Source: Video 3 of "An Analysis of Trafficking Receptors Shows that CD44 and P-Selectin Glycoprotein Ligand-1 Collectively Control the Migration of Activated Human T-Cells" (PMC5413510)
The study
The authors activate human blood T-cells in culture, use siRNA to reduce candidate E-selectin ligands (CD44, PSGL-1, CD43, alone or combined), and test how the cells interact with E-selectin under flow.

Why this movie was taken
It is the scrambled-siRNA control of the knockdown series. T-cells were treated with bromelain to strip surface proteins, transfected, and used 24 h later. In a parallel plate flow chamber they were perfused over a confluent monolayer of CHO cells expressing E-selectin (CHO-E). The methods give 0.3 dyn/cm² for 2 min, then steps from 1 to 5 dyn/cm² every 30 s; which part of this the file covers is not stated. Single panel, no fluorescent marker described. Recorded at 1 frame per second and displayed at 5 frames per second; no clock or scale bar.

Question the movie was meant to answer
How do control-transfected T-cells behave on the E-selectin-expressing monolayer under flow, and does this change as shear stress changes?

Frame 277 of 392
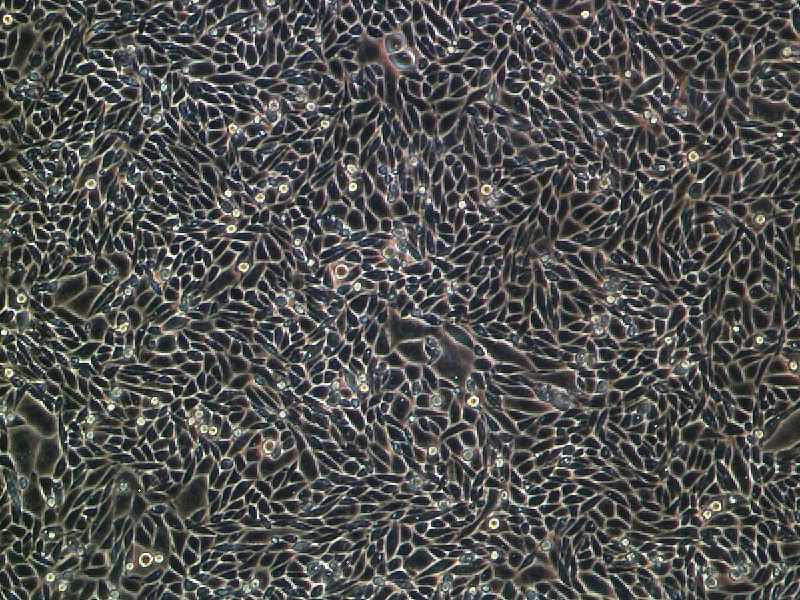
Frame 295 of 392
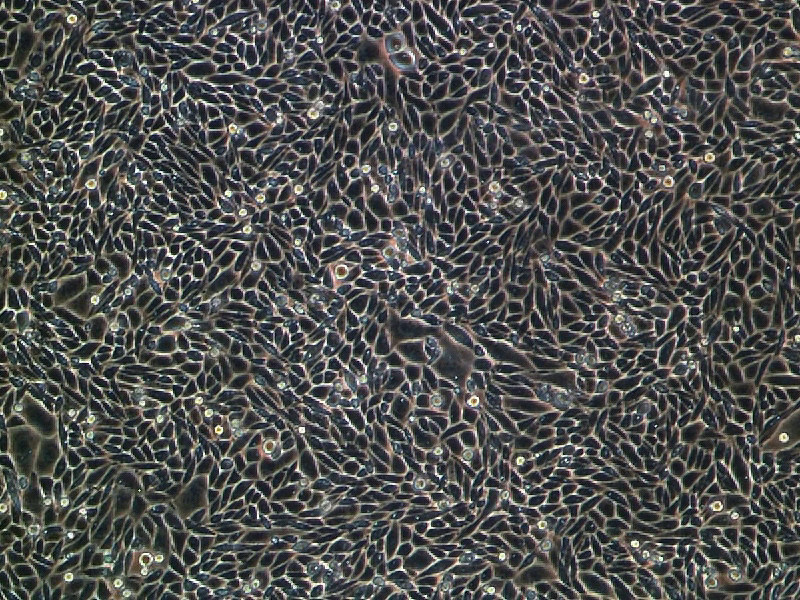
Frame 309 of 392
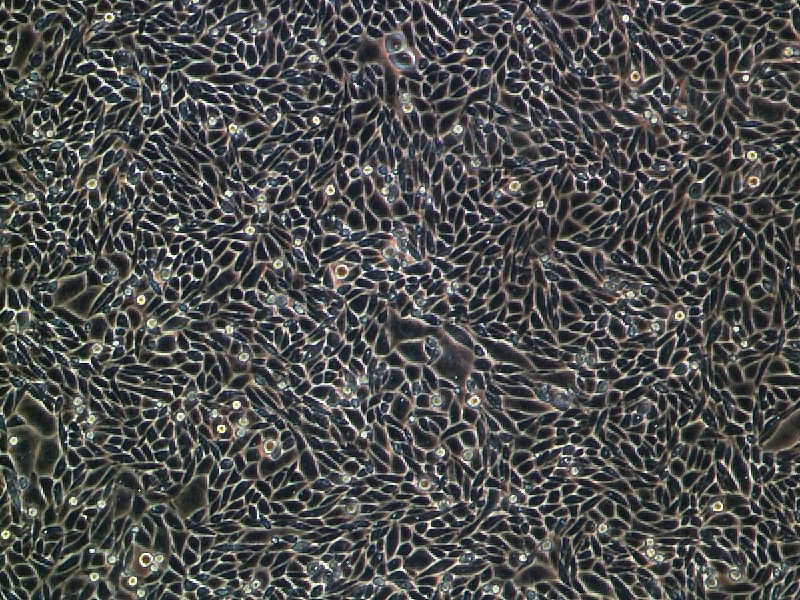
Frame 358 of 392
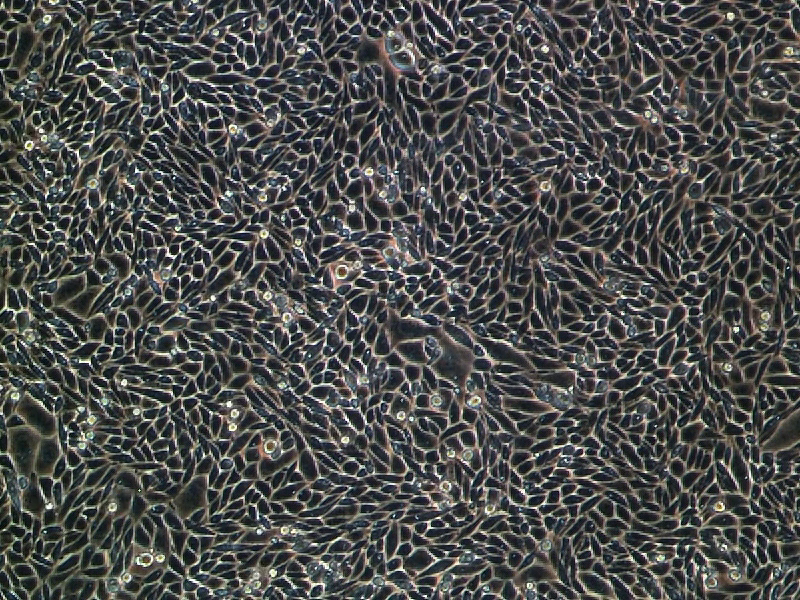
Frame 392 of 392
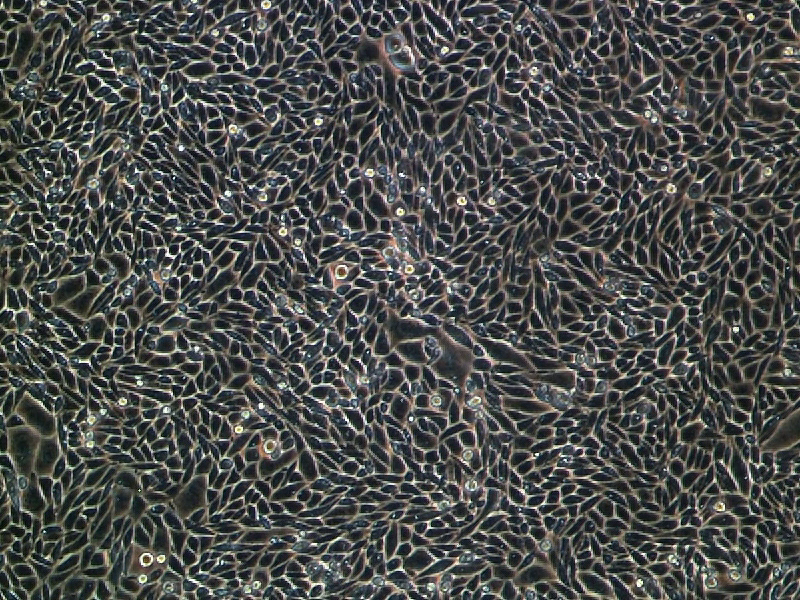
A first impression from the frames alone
T-cells spring back upstream when flow stops, including firmly held ones. Seen: from 389 forward rolling ceases and most T-cells shift upstream by about a tenth of a diameter while the CHO borders stay put. Inference: apparently fixed cells were storing elastic strain in membrane tethers, stretched microvilli, a sheared cell body or compliant CHO membrane. The recoil could serve as a label-free readout of how each cell carries load. A brief backflow as the pump stops is a serious alternative, and one frame per second cannot resolve the time course.

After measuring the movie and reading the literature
Cells spring back upstream when flow drops
When the flow over a cell layer was cut, most T-cells rolling or sitting on it slipped back upstream by a small distance, and in one companion movie they kept doing so while loose cells still drifted downstream, which points to stretched attachments or leaning bodies relaxing rather than to the fluid washing them back.

First, what is missing. Frames are one second apart, so the first moment of the flow drop is unseen. Free cells that reveal the fluid's direction are clear in one of four movies with a drop. No tether is visible in any.

A T-cell on E-selectin is dragged forward by fluid and held by bonds. If something in that linkage is stretched, reducing the drag should let the cell come back. In the control movie it does. By four frames after the drop 52 of 56 matched objects lie upstream by more than 0.15 px and none downstream; former rollers return a median 1.96 px, slow or held ones 0.52 px, the CHO layer 0.04 px. A cell is about 10 px wide. A null pair under flow gave 0 of 59. All three other movies with a drop (Videos 4, 5, 7) repeat it, in 23 of 48, 46 of 98 and 27 of 31 objects within one second, none downstream. Videos 6 and 8 have no drop.

The serious rival was backflow. Video 5 tests it. There 10 of 10 hand-linked free cells cross the field downstream from frame 394 on, slowing as they go (positions). In frames 395-407, 44 of 84 bound objects still move upstream and 1 downstream, against 3 and 2 of 80 CHO windows, and 0 of 80 upstream in an earlier window under flow. So flow had fallen but was still forward, and 'flow stops' is too strong for this movie. Five of five distinct oblique rollers in the main movie also retraced their slant.

Evidence against a simple account: 39 of those 84 objects did not move measurably; a cruder tracker gave 26 of 125 downstream; image sharpness changes slightly at the drop, so a small focus shift may add to the smallest displacements. The unselected relaxation time, 3.7 s, mixes material response with decaying flow.

Release of stored strain is the best reading, about 80%. Where the strain sits is untested. Three of three round bodies that were on the layer before any T-cell also recoiled, by 0.4-1.1 px, so for held objects leaning bodies or a soft CHO layer suffices. Tethers are likely for rollers by inference only. The proposal that recoil reads T-cell ligands is thus only partly supported.

The paper does not report it: Figure 4 plots rolling-cell numbers, and Figures 1 and 3, the Methods and the supplement add nothing on it. Load-bearing, retracting tethers are established in neutrophils, and a 2012 retraction paper could not be opened. This is a new example of known mechanics.

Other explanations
Backflow at pump stop, about 15% as main cause in the main movie. For: common direction, largest in the first second, no tracer there. Against: in Video 5 10 of 10 free-cell tracks go forward from 394 on while 44 of 84 bound objects still go back. A reversal inside 391-394 is untested. || Focus or pressure change shifting raised objects, about 5-10% as main cause, possibly a part of the smallest held-cell shifts. For: texture and sharpness change at 388-390. Against: 0.1 to about 10 px spread, dependence on previous speed, retraced slants. || Stage drift, under 1%: CHO -0.04 px. || Codec artefact, under 1%: not at a keyframe, seen at 4 of 4 flow drops. || Active upstream crawling, under 2%: starts with the drop and is shared by 3 of 3 bodies that preceded the T-cells.

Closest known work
Nearest opened: PMC8230032 (passages), review of neutrophil tethers: viscoelastic load response, long tethers retract given time, composite tethers from leukocyte and endothelial cell. Same: mechanics that predicts recoil. Differs: neutrophils, no field-wide whole-cell recoil on a flow drop in the passages read. || PMC4928115 (opened, passages): rolling mouse neutrophils on P-selectin; a breaking tether gives a forward microjump, so tethers bear load. Differs: loses the tether instead of the drag. It cites Liu & Shao 2012, 'Tangential tether extraction and spontaneous tether retraction of human neutrophils' (PMC3514515, tried, not open), by title probably nearer still. || PMC6527389, PMC10651737 (abstracts only): active upstream migration, a different process. Left as new: human T-cells on an E-selectin-bearing cell layer, recoil across a field, with free cells as an internal flow tracer in one movie.

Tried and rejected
Drift, keyframe artefact and CHO shift as full causes. First detector without background subtraction picked mostly CHO edges. Stepwise tracker in Video 5, 26 of 125 downstream, replaced by fixed template. Relaxation fit on cells selected for recoil replaced by an unselected fit. Video 8 end shift: slow drift. Knockdown comparison of recoil size: not attempted, one movie each and unequal post-drop lengths. Tracers in the main movie and Videos 4, 7: none clear. Absolute loading distance since frame 235: unreliable.

